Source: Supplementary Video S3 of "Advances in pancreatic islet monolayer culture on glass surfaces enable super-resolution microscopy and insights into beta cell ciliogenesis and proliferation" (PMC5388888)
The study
The authors dissociate rat or human islets, grow the cells as monolayers on coated glass for microscopy, compare coatings and culture media, and test the state and function of the beta cells.

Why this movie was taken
It is one of a pair comparing beta cells grown in two media; this one is neuronal medium, the other islet basal medium. Neonatal rat islet cells on laminin-coated glass carry an adenovirus expressing the cytosolic ratiometric calcium sensor YC3.6cyto (Cameleon) from the rat insulin promoter, so it marks beta cells. Live epifluorescence, 40x objective, 37 °C, one greyscale panel. The sensor is read at 480 and 535 nm; which channel is shown is not stated, so the direction of brightness change with calcium is uncertain. Solutions are added by hand to the dish: 2.5 mM glucose baseline, 16.7 mM glucose, diazoxide (100 µM, opens ATP-sensitive K+ channels), then KCl (35 mM, to depolarise the membrane); labels name the condition. Printed clock 00:00 to 32:44 min, about 4 s per distinct frame. Scale bar 20 µm.

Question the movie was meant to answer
Does the sensor signal in these cells change under each solution, and if so how, when and in which cells?

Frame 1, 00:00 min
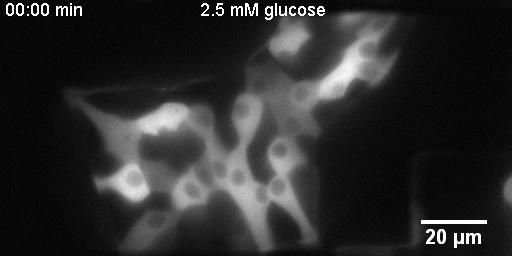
These neonatal rat beta cells have spread on laminin into a connected, flattened network, and those that expressed YC3.6cyto are visible because the insulin promoter drives the sensor. Cell bodies touch, several taper into extensions, and one thin process runs from the tip of an outlying cell toward the cluster. The sensor fills the cytoplasm but is weaker over the round nuclei, as expected for a protein too large to enter them readily. Untransduced cells or non-beta cells could occupy the dark gaps unseen.

In beta cells generally, glucose metabolism raises ATP/ADP, which closes K-ATP channels; the membrane depolarises, voltage-gated calcium channels open, and calcium entry triggers insulin release. The solutions test this chain in order: 16.7 mM glucose should drive it, diazoxide should hold K-ATP channels open and silence it, and KCl should depolarise the cells directly, bypassing metabolism.

At 2.5 mM glucose, most K-ATP channels are probably open and the cells near rest, but one frame cannot show whether any are spontaneously active. The large brightness differences between neighbours probably reflect sensor expression and cell thickness rather than calcium, since a single channel gives no ratio. Each cell must therefore be compared with its own baseline.

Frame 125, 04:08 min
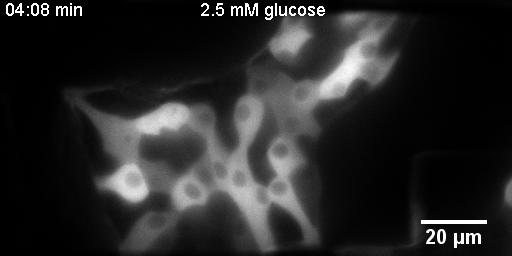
Several beta cells fire once together early in low glucose, then the network holds a quiet baseline. At 00:20 the dimmer neighbour of the cell below the teardrop-shaped cell brightens by about a fifth; by 00:24 the cell below the teardrop, the teardrop and the round-nucleated lower-edge cell have joined, by roughly 7 to 13%, and all are back by about 00:32. If brightness reports calcium, this is a brief depolarisation spreading among neighbours at 2.5 mM glucose, perhaps spontaneous or perhaps provoked by handling at the start of recording. The outlying and upper cells take no part, so a focus or lamp change does not explain it.

No other transient appears in any cell through 04:08. This fits low metabolic drive, with enough K-ATP channels open to keep the membrane mostly near rest and most voltage-gated calcium channels closed. The cells are near threshold enough to fire once, but not driven to repeat it.

The cell bodies stay spread and attached. The strand along the upper margin becomes straighter while the broad outlying cell's long process looks fainter, probably slow cytoskeletal remodelling, although a small focus drift could contribute.

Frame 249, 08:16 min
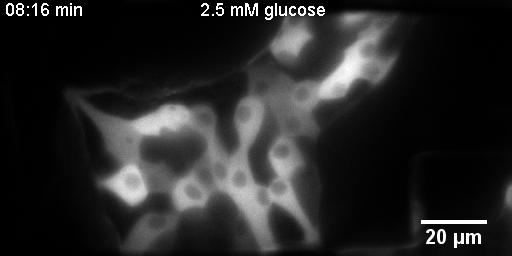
The beta cells stay silent for these four minutes in 2.5 mM glucose: no cell shows a sustained, coordinated or brief YC3.6cyto transient above about 5% of its own level. This is what a membrane held near rest by open K-ATP channels should look like, and it gives each cell a clean reference for judging 16.7 mM glucose. Bright and dim neighbours keep their ranking. That does not exclude bleaching, because the display appears to be scaled to the brightest cell in each frame, which would hide a loss shared by all cells.

The monolayer itself is slowly mobile. The brightest cell at the outlying side becomes slightly more angular, and its bright neighbour above changes its outline a little, while both stay attached. These gradual shifts probably reflect cytoskeletal tension and adhesion turnover on laminin. The fine strand along the upper margin looks more continuous by 08:16; remodelling or focus could both do this.

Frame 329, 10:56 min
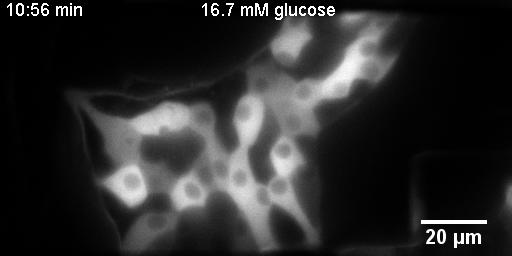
High glucose starts the beta cells firing one local group after another. The 16.7 mM label appears at 08:52. Within 4 to 8 s the dimmer neighbour of the cell below the teardrop, that cell itself and the teardrop brighten briefly, the second staying raised to about 09:20. This is probably too fast for glucose uptake and metabolism, so it may be a handling effect of adding solution, or spontaneous firing.

The brightest outlying cell and the broad cell beside it then rise together by about 13% at 09:20 to 09:28. At 09:44 the teardrop cell fires, followed within 4 to 8 s by the faint cell beside it, the small and uppermost cells, and the round cell across the gap, each rising about 12 to 26%. The lower-edge cell and the pale cell below it fire from 10:00 to 10:28. A second event starts in the teardrop at 10:48 and includes the round, faint, small and lower-edge cells by 10:56.

The lag of nearly a minute to the first large group event fits metabolic closure of K-ATP channels. Rises of one or two 4-s steps with slower falls suggest threshold depolarisation and calcium entry followed by clearance, so brightness probably rises with calcium. Outlines barely change, so contraction is unlikely.

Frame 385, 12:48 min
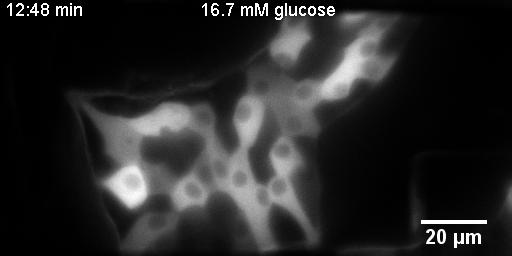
High glucose is driving repeated, brief activations in groups of beta cells rather than a sustained rise. The teardrop cell and the round cell across the gap fall to near baseline by 11:12 and stay quiet until 12:04, when the teardrop and the lower-edge cell begin to rise together. At 12:08 both are up by more than a fifth with the round and faint upper cells, and over the next 4 to 8 s the cell below the teardrop, its dimmer neighbour and, more weakly, the small upper cell join. All fade by about 12:30. The teardrop's last two peaks are 76 s apart. This suggests bursts of depolarisation and calcium entry, each ended by repolarisation and calcium removal.

Shared events in cells that do not all touch, with lags of a few seconds, suggest electrical coupling, probably gap junctions through intervening or unlabelled cells. In islets, connexin36 junctions coordinate such fast calcium events [PMC9240343]. Coupling is incomplete: at 12:48 the outlying cell rises by about 18%, the teardrop is on its way up again, and the round cell has not moved. The slight dimming of the remaining cells at 12:48 is probably display rescaling to the outlying cell, not a fall in calcium.

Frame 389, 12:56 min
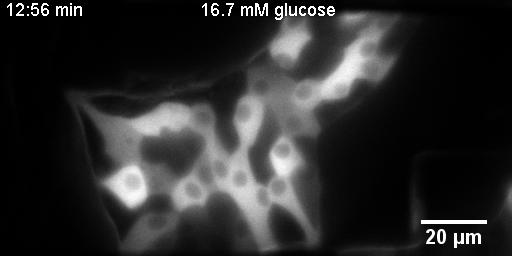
A calcium-like wave crosses the central and upper beta cells in about 8 s. The teardrop cell, already up by 12:48, peaks at 12:52, when the faint cell beside it and the uppermost cell have each risen by about a fifth. The round cell across the gap has barely begun at 12:52 and is up by about a quarter at 12:56, as the teardrop starts to fall. The small upper cell, the dimmer neighbour of the cell below the teardrop and, less strongly, that cell itself also join by 12:56. If brightness reports calcium, a rise within one 4-s step suggests that each membrane crossed threshold and opened voltage-gated calcium channels.

The teardrop again leads the round cell by one step, as it did in the earlier group events. A repeated order with a few seconds' delay is hard to ascribe to independent rhythms and fits local gap-junction coupling, although a shared diffusible signal could also recruit neighbours. The cell touching the round one from below has barely moved yet, so contact alone does not ensure equal recruitment. The outlying cell stays bright, starting to ease at 12:56. The lower-edge cell remains near baseline.

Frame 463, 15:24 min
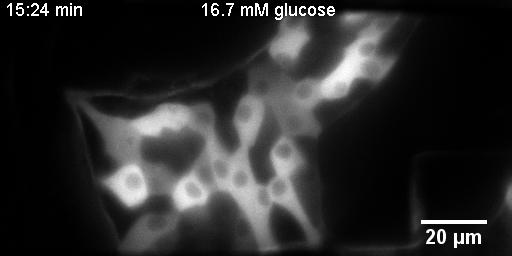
High glucose drives the beta cells as at least two coupled groups that sometimes overlap. The 12:56 event ends by spreading to the cell below the teardrop at 13:00, the cell beneath the round one at 13:04 and weakly to the lower-edge cell, and all settle by about 13:20. The lower-edge cell then fires almost alone at 13:44, up by a quarter.

The upper group fires next: the small upper cell starts at 14:36, the teardrop climbs from 14:40, and by 14:48 the teardrop, round, faint, small and uppermost cells are all up by about 15 to 25%, while the lower-edge and outlying cells stay flat. The round cell's modest brightness at 15:00 is the tail of this event. At 15:24 the lower-edge cell peaks again, with its neighbour toward the centre rising.

The teardrop, round and faint cells share every group event since 09:44, which supports close coupling among them, probably through gap junctions. The lower-edge cell joins some events and has others of its own, so coupling between territories is weaker or conditional. Differences in K-ATP conductance and metabolism could set which territory fires first.

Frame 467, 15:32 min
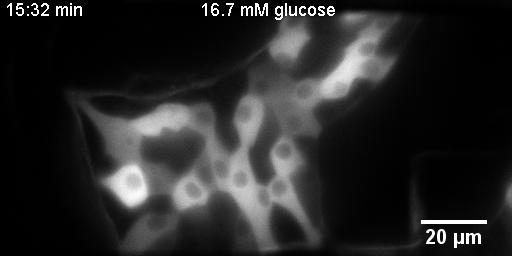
An activation starting in the lower-edge beta cell is passed to its surroundings within 4 s. The lower-edge cell, up by about a quarter at 15:24, is still high at 15:28 and has lost more than half of its rise by 15:32. As it begins to fall, its dimmer neighbour toward the centre reaches its own peak at 15:28, and the cell below the teardrop and, more weakly, the teardrop rise with it. The outlying cell jumps by about 15% at 15:28 and a little more at 15:32. The opposite directions of the lower-edge and outlying cells are therefore successive phases of one sequence, which fits local electrical coupling, although chance overlap with the outlying cell's own rhythm remains possible. The round and small upper cells stay out of it.

If brightness reports calcium, the lower-edge cell's membrane has repolarised and closed its voltage-gated channels, leaving pumps and exchangers to clear calcium; calcium release from YC3.6 may add delay. Part of its apparent fall, and the slight dimming of uninvolved cells, is probably display rescaling while the outlying cell is the brightest. The outlying cell also brightens over its nucleus, probably from cytoplasm above and below it.

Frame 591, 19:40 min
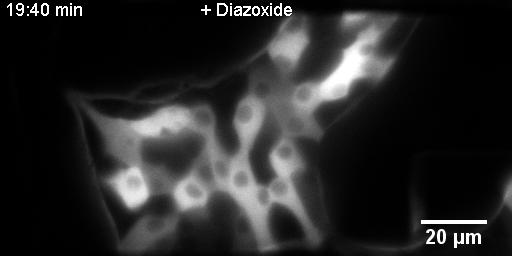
Under high glucose the beta cells still fire in groups, but less often. After 15:50 only the small upper cell fires, at 16:40, until a group event at 17:36 to 17:56: the teardrop leads, the round cell follows 4 s later with the faint and small upper cells, and the last two peak a second time at 17:48 with the uppermost cell. The outlying cell fires alone at 18:48 to 19:00 and is back near its former level by 19:12.

The diazoxide label appears at 19:24. A small focus or lamp disturbance at 19:32 probably marks solution reaching the dish. At 19:40 the bright elongated upper cell rises by about 9% and the small cell beside it and the lower-edge cell by about 16 to 18%, with the teardrop and uppermost cells starting up. This is opposite to the expected effect of opening K-ATP channels, which should hyperpolarise the cells and stop calcium entry. Probably the drug had not yet acted and this is a glucose-driven burst, perhaps triggered by pipetting. The outlying cell's fall from its 18:52 peak came before the label, so it cannot be credited to diazoxide.

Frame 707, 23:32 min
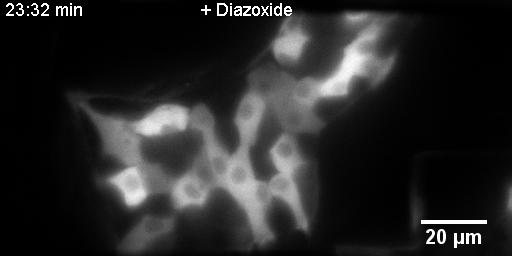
Diazoxide silences the beta cells, after one last burst across the network. At 19:44 to 19:48 the teardrop, the uppermost cell, the cell below the teardrop and its dimmer neighbour join the elongated, small and lower-edge cells, each rising by roughly 7 to 18%. All are back near baseline by about 20:10, some 45 s after the label. From then to 23:32 no cell fires, although glucose is presumably still present, as the "+" implies. Open K-ATP channels would let potassium leave, hold the membrane below threshold and keep voltage-gated calcium channels shut, while pumps clear residual calcium. Firing had already slowed before the drug, but over three minutes without a transient in any cell exceeds the earlier pauses of the network as a whole. This supports brightness rising with calcium.

Slow changes of baseline in some cells have no transient shape and are probably focus, cell shape or display scaling. The peripheral strands fade and nuclear edges soften, so focus drift is likely and the strands are a poor sign of retraction. The bright cell above the outlying one becomes more compact and smooth-edged from about 22:16, perhaps through cortical contraction or weaker adhesion, so its brighter look need not mean calcium.

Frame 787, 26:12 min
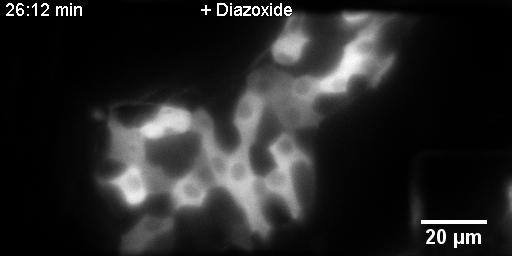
Diazoxide keeps the beta cells electrically quiet: none shows a YC3.6cyto transient, as expected if open K-ATP channels hold the membrane below threshold despite the glucose.

The main change is mechanical. The dim, broad cell between the two brightest outlying cells loses its pointed outer corner. The tip creeps inward by about 1 µm from 24:00 to 25:24, then retreats about 6 µm in the next 24 s, and roughly another micrometre by 26:12. As it slows, the cell behind it thins, so the end is left as a small bead joined to the body by little or nothing visible. This sudden release after a slow creep suggests that adhesions failed under actomyosin tension and the edge recoiled. The size of the displacement makes focus drift an inadequate explanation. A lower process on the opposite side of the network shortens more gradually, and the bright upper outlying cell becomes lumpier.

The retracting cell shows no large accompanying signal jump, so a calcium burst is not an obvious trigger. Cumulative light stress or adhesion loss is possible; timing alone cannot implicate diazoxide.

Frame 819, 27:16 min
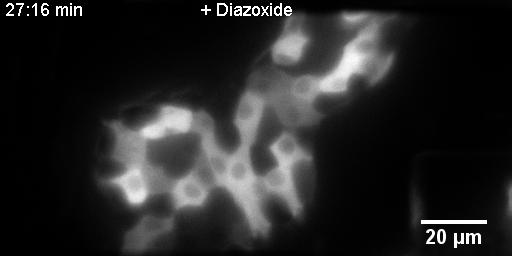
Diazoxide still holds the beta cells quiet: over this minute no cell shows a new or sustained YC3.6cyto rise, as expected if open K-ATP channels keep the membrane below threshold.

The dim, broad cell continues to draw in its outer edge. The bead at its former tip moves about 4 µm toward the cell body, with a faint link visible by 26:44, and by 26:56 to 27:16 it has become the tip of a new pointed corner. The bead is therefore probably the end of the cell's own process, joined by a tether too thin to see, rather than a fragment left on the laminin. Cortical tension probably reeled it in as its contacts gave way, more slowly than the first recoil. The cell's upper corner meanwhile slides away from the fine marginal strand and that connection fades, through loss of hold or partly through focus.

The cell's own signal shows no transient during this, so mechanical change does not visibly trigger calcium entry.

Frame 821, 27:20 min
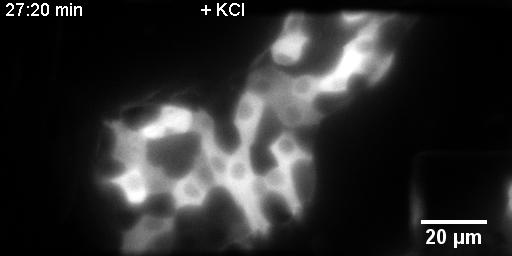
High potassium appears to depolarise the beta cells together. Within one 4-s step, as the KCl label appears, the YC3.6cyto signal rises by about 20% in every labelled cell, including the bright cell above the outlying one, which had shown no clear transient before. Raising external potassium to 35 mM should move the potassium equilibrium potential to roughly −35 mV. The K-ATP channels held open by diazoxide would then clamp the membrane near this level, opening voltage-gated calcium channels without help from metabolism. The synchrony reflects the shared stimulus and says nothing about coupling.

The size of the step is uncertain. The diffuse glow between cells rises by the same fraction, and until now the brightest cell was scaled to the display limit, whereas several cells now exceed it, so a change in display range may contribute and the brightest cells' rise is cut off. A similar, nearly even rise follows KCl within 8 s in both companion movies, which makes a real shared response likely. It supports brightness rising with calcium and suggests that the quiet cells were still excitable. Cell outlines hold, making contraction an unlikely cause.

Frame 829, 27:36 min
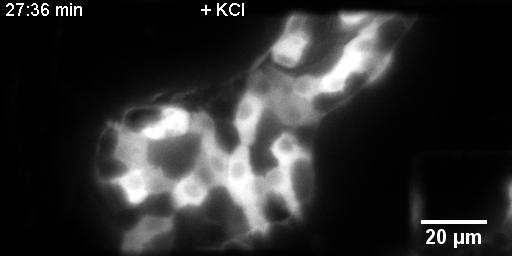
The beta cells stay activated under high potassium over these 16 s, with no cell returning to its diazoxide level. After a slight dip at 27:24 in many cells, the YC3.6cyto signal climbs again by 27:36, by about 10% in the teardrop cell, the round cell across the gap, the lower-edge cell and the small upper cell. The outlying cell gains about half as much and the faint cell beside the teardrop almost nothing. If brightness reports calcium, steady depolarisation is keeping some voltage-gated calcium channels open, so entry still exceeds clearance in most cells, to different extents. The brightest cells are cut off by the display limit, so their gain may be larger than it looks.

The fine strands around the network sharpen together at 27:36, so the focus has probably moved toward the glass and the size of this second rise is uncertain. Thin arcs now bound dark spaces beside the dim, broad cell; these may be beta-cell processes wrapping unlabelled neighbours. They appear too quickly and widely to be new growth, so they were probably there but out of focus.

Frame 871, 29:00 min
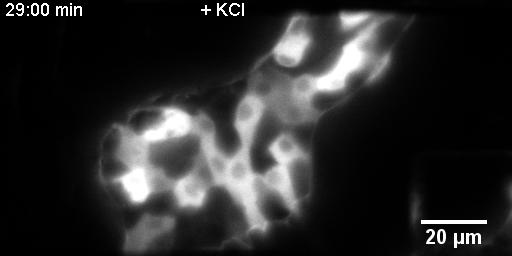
The beta cells pass a peak under high potassium and then partly decline together. Most cells reach their brightest between 27:44 and 28:00. The teardrop cell, the cell below it, the round cell across the gap, the lower-edge cell and the small and faint upper cells then all fade, by about 9 to 16% at 29:00, while staying well above their diazoxide level. If brightness reports calcium, calcium-dependent inactivation has probably reduced voltage-gated channel current while pumps and exchangers caught up, giving a peak and a lower plateau.

The outlying cell also climbs to its peak by about 27:44, hiding its nucleus, and seems to hold there. Its brightness is at the display limit from then on, as it is in the elongated upper cell and the bright cell above the outlying one, so a parallel decline in these cells could not be seen. Sharper marginal strands show that the focus moved as the signal peaked, so focus may exaggerate both the peak and the fading.

The dim, broad cell and its bounding arc draw inward slightly, probably continuing its slow loss of spread.

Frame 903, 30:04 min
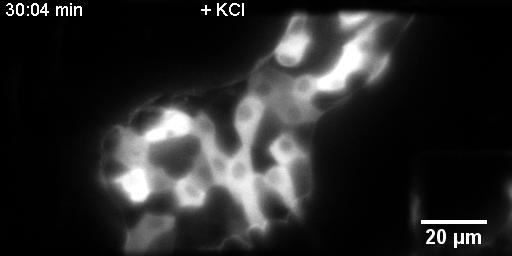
High potassium now holds the beta cells at a steady plateau. The central cells' earlier fading has largely levelled off: the teardrop cell, the cell below it and the round cell across the gap change little over this minute, the lower-edge cell stays bright, and the outlying cell remains very bright over its nucleus. No cell resumes the transients seen in glucose. If brightness reports calcium, entry through voltage-gated channels that have not inactivated probably now roughly balances removal by pumps and exchangers. The outlying cell is near display saturation, so small changes there could be hidden.

The outer edge of the dim, broad cell keeps remodelling. Its bounding arc becomes less smooth and draws inward around two dark pockets, most clearly by 30:04, while the cell's own signal stays about level. This is probably continued tension and adhesion loss. The arc also blurs, as do strands on the opposite margin, so focus drift may exaggerate the change.

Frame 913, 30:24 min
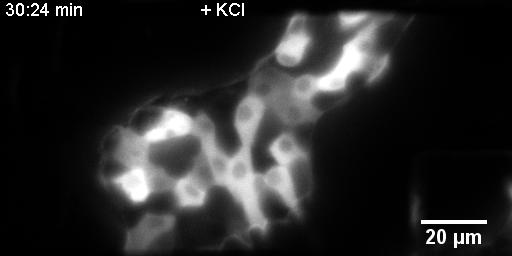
The beta cells stay on their high-potassium plateau for these 20 s, with no new transient and no return to the diazoxide level. The teardrop cell, the cell below it, the round cell across the gap and the lower-edge cell hold nearly level, apart from two single-frame dips of about 3% at 30:08 and 30:24. Cells, marginal strands and background glow dim together in these frames, and the first dip has largely recovered 4 s later, so this is a lamp, exposure or display change rather than a fall in calcium.

If brightness reports calcium, entry through the channels still open probably continues to match removal by pumps and exchangers. The flat traces also fit a membrane clamped by external potassium, which would leave little room for the repolarisation that ended each burst in glucose.

The dim, broad cell and its bounding arc nearly keep their position, so its inward remodelling has barely advanced.

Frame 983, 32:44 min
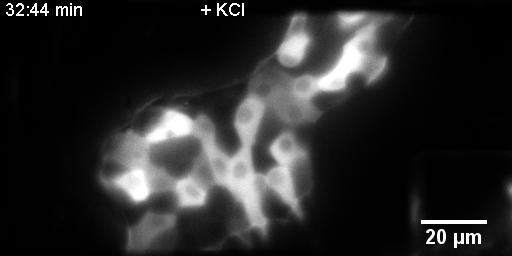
The beta cells end the recording still on their high-potassium plateau, with no new transient and no coordinated fall through 32:44. The teardrop cell, the round cell across the gap and the lower-edge cell stay nearly level, while the outlying cell eases slightly. If brightness reports calcium, calcium entry still roughly balances removal more than five minutes after KCl. Without washout, reversibility is untested.

The dim, broad cell changes its outer margin gradually: the upper of the two dark pockets beneath its arc becomes smaller and less distinct. The cell may be respreading or the arc may be collapsing onto it; fading fine strands indicate that focus drift contributes.

Across the movie, these cells fired once together and then were quiet in low glucose, fired repeatedly in local groups in high glucose, fell silent within a minute of diazoxide and rose together in KCl. That sequence fits K-ATP-controlled excitability with local coupling, and with brightness probably rising with calcium, though only the 480/535 nm ratio could confirm it.

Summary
Beta cells couple glucose metabolism to calcium entry through K-ATP channels, and this sequence tests successive links in that chain. In 2.5 mM glucose several cells fired once together (00:20 to 00:32); the YC3.6cyto signal then stayed quiet until 08:52, as expected if open K-ATP channels kept the membranes near rest. High glucose was labelled at 08:52. A small central response followed within 4 to 8 s, the outlying cell fired at 09:20, and the teardrop and its neighbours from 09:44. Brief group activations of about 12 to 30% then recurred, fitting closure of K-ATP channels, threshold-driven calcium entry and spread between cells.

Diazoxide was labelled at 19:24. One last burst crossed much of the network (19:40 to about 20:08), then no transient was seen before KCl, consistent with K-ATP channels reopening. At 27:20, KCl raised the signal by about 20% across the network in one 4-s step. It peaked between 27:44 and 28:00, fell partly by 29:00 and held a plateau to 32:44. Meanwhile one broad cell pulled in its outer corner, abruptly from 25:24.

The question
Largely yes, for timing and recruitment. High glucose gives repeated transients. The teardrop, round and faint upper cells share six group events, starting near 09:44, 10:48, 12:04, 12:48, 14:40 and 17:36, usually with the small upper cell and often the uppermost one. The lower-edge cell joins some and also fires apart (10:08, 13:44, 15:24), and the outlying cell follows its own times (09:24, 12:48, 15:28, 18:52). Firing thinned after 15:50. Diazoxide is followed within about 45 s by silence, until 27:16. KCl gives a simultaneous, sustained rise in all labelled cells. Fast rises with slower decays, the diazoxide silence and the KCl rise all support brightness increasing with calcium. Amplitudes are not reliable: the display appears to be scaled to the brightest cell before KCl and is cut off after it, and focus and cell shape also change. One channel without a ratio cannot give calcium levels. A comparison of media cannot be drawn from this movie alone.

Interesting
1. Activity spreads in order. The teardrop leads the round cell by about 4 to 8 s in nearly every group event, and at 15:24 to 15:32 activity passes from the lower-edge cell to central and outlying cells. This suggests local gap-junction coupling within territories, weaker between them. I am confident of the grouping, less of its cause. Ratio traces with connexin-36 blockade, dye transfer and purinergic blockers would test it.

2. Brief multi-cell bursts follow the glucose label (08:56) and the diazoxide label (19:40), too soon or in the wrong direction for the drug's expected action. Pipetting may trigger cells mechanically, but a similar burst at 00:20 had no labelled change of solution, so chance is possible. Confidence is low; mock additions of the same solution would test it.

3. The broad cell's tip retreats about 6 µm in 24 s during diazoxide (25:24 to 25:48), then is reeled in as a bead, and by 27:36 thin arcs bound dark pockets beside it. Adhesions may fail under tension, and beta-cell processes may wrap unlabelled cells. The retraction is clear; its cause and the wrapping are guesses. A membrane dye, islet-cell markers, myosin inhibition, and light-only and vehicle controls would help.

